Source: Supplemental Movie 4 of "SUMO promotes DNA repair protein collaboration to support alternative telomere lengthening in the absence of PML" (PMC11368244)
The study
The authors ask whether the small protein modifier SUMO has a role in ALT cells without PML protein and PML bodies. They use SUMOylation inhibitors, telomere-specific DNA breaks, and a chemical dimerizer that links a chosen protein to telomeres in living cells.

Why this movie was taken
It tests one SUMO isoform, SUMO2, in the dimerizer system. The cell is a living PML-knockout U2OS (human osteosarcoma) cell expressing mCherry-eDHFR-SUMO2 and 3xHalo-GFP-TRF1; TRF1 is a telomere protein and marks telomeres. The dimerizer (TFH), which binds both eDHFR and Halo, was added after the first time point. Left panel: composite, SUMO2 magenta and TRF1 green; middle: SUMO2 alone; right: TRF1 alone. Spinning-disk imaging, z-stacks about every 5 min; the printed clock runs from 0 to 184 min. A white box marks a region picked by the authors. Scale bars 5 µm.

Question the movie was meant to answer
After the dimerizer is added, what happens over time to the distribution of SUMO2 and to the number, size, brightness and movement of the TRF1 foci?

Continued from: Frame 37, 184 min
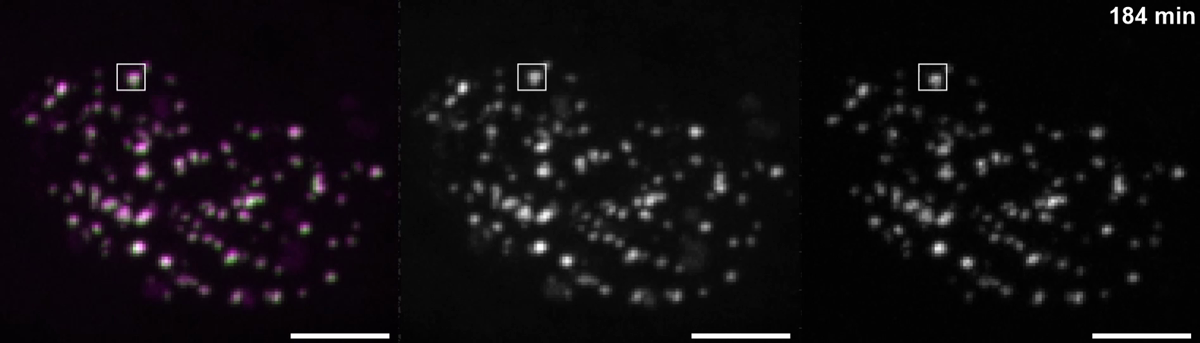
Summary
TRF1 sits on telomere repeats and carries Halo; the dimerizer binds Halo and captures eDHFR-SUMO2 from the nucleoplasm, turning each telomere into a dense SUMO2 platform without PML. At 0 min TRF1 marks many dozens of scattered telomeres, while SUMO2 is mostly diffuse apart from one bright TRF1-poor body. SUMO2 is still diffuse at 9 min, appears faintly on telomeres at 13 min, and matches TRF1 closely by 18 min. SUMO2 per unit TRF1 levels off at about 28 min and stays roughly steady to 184 min.

Telomere contacts develop more slowly and stay local. Two foci beside the TRF1-poor region, already touching at 9 min, pack into one body by 38 min, hold for about 45 minutes, then are drawn out into a chain by 89 min. Many other pairs touch, part or change partners. The boxed pair abuts early (9–44 min), separates, meets again at 114 min, is pulled apart at 124 min, and is compact from about 129 min, with one dominant TRF1 peak by 184 min. Weak SUMO2 bridges to SUMO-interacting partners, competing with chromatin motion, could explain this, but the movie does not show those partners. In other work, engineered SUMO and SUMO-binding scaffolds do cluster ALT telomeres (PMC11871798).

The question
SUMO2 moves from the nucleoplasm to nearly all visible telomeres (0 against 18 min) and remains there; this part is answered clearly. TRF1 foci do not become fewer: about 80 at 0 min, 55 at 9 min, 85 at 44 min, 95 at 139 min and 90 at 184 min. The early dip and recovery most likely come from telomeres leaving and re-entering the imaged volume. Typical focus size stays close to the optical limit with at most a slight rise, and brightness rises modestly as more of the nucleus comes into view. Counted the same way, the paper's SUMO3 movie shows a modest fall in foci and about a 50% gain in their area, whereas a SUMO3 mutant that cannot bind SUMO-interacting motifs is recruited with little change in either; by these two measures this cell resembles the mutant more than SUMO3, but each is a single cell. Shared nuclear drift and rotation dominate movement, with local approaches and separations added. The boxed pair (compare 109, 124, 139 and 184 min) supports probable local fusion, consistent with the authors' own label for the box. Clustering is therefore only partly answered: one cell, without a no-dimerizer or SUMO2 binding-mutant control, cannot show that SUMO2 caused it.

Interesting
1. Equally loaded telomeres behave differently: the boxed pair stays compact for about 55 minutes to the end, whereas the body beside the TRF1-poor region packs for about 45 minutes and then opens. Both pairs appear to have touched before SUMO2 arrived, so meeting does not need SUMO2; staying together might. I am fairly sure of these histories, unsure of their cause. Track pairs in 3D after drift correction, with and without dimerizer, and compare SUMO2 mutants that cannot bind such partners or cannot conjugate.

2. The bright SUMO2 body seen at 0 min is gone by 9 min, before telomeric SUMO2 is visible. Nearby telomeres vanish with it, which points to a change in imaged volume; yet when telomeres at that end return at about 44 min, only a faint SUMO2 patch returns with them, at roughly a quarter of the brightness. It may therefore also have shrunk or given up SUMO2; a link to the dimerizer is speculative. Image it for longer and deeper beforehand, with solvent alone, and co-label candidate nuclear-body proteins.

3. Telomeres line up in rows, notably along the TRF1-poor region at 89–104 min, and bend together without compacting. At 9–13 min the SUMO2 haze is also excluded from that region, as it would be from a nucleolus whose border organises them. I am fairly sure of the alignment, unsure of the cause. Co-image a nucleolar marker and chromatin, and test whether rows form without SUMO2 recruitment.

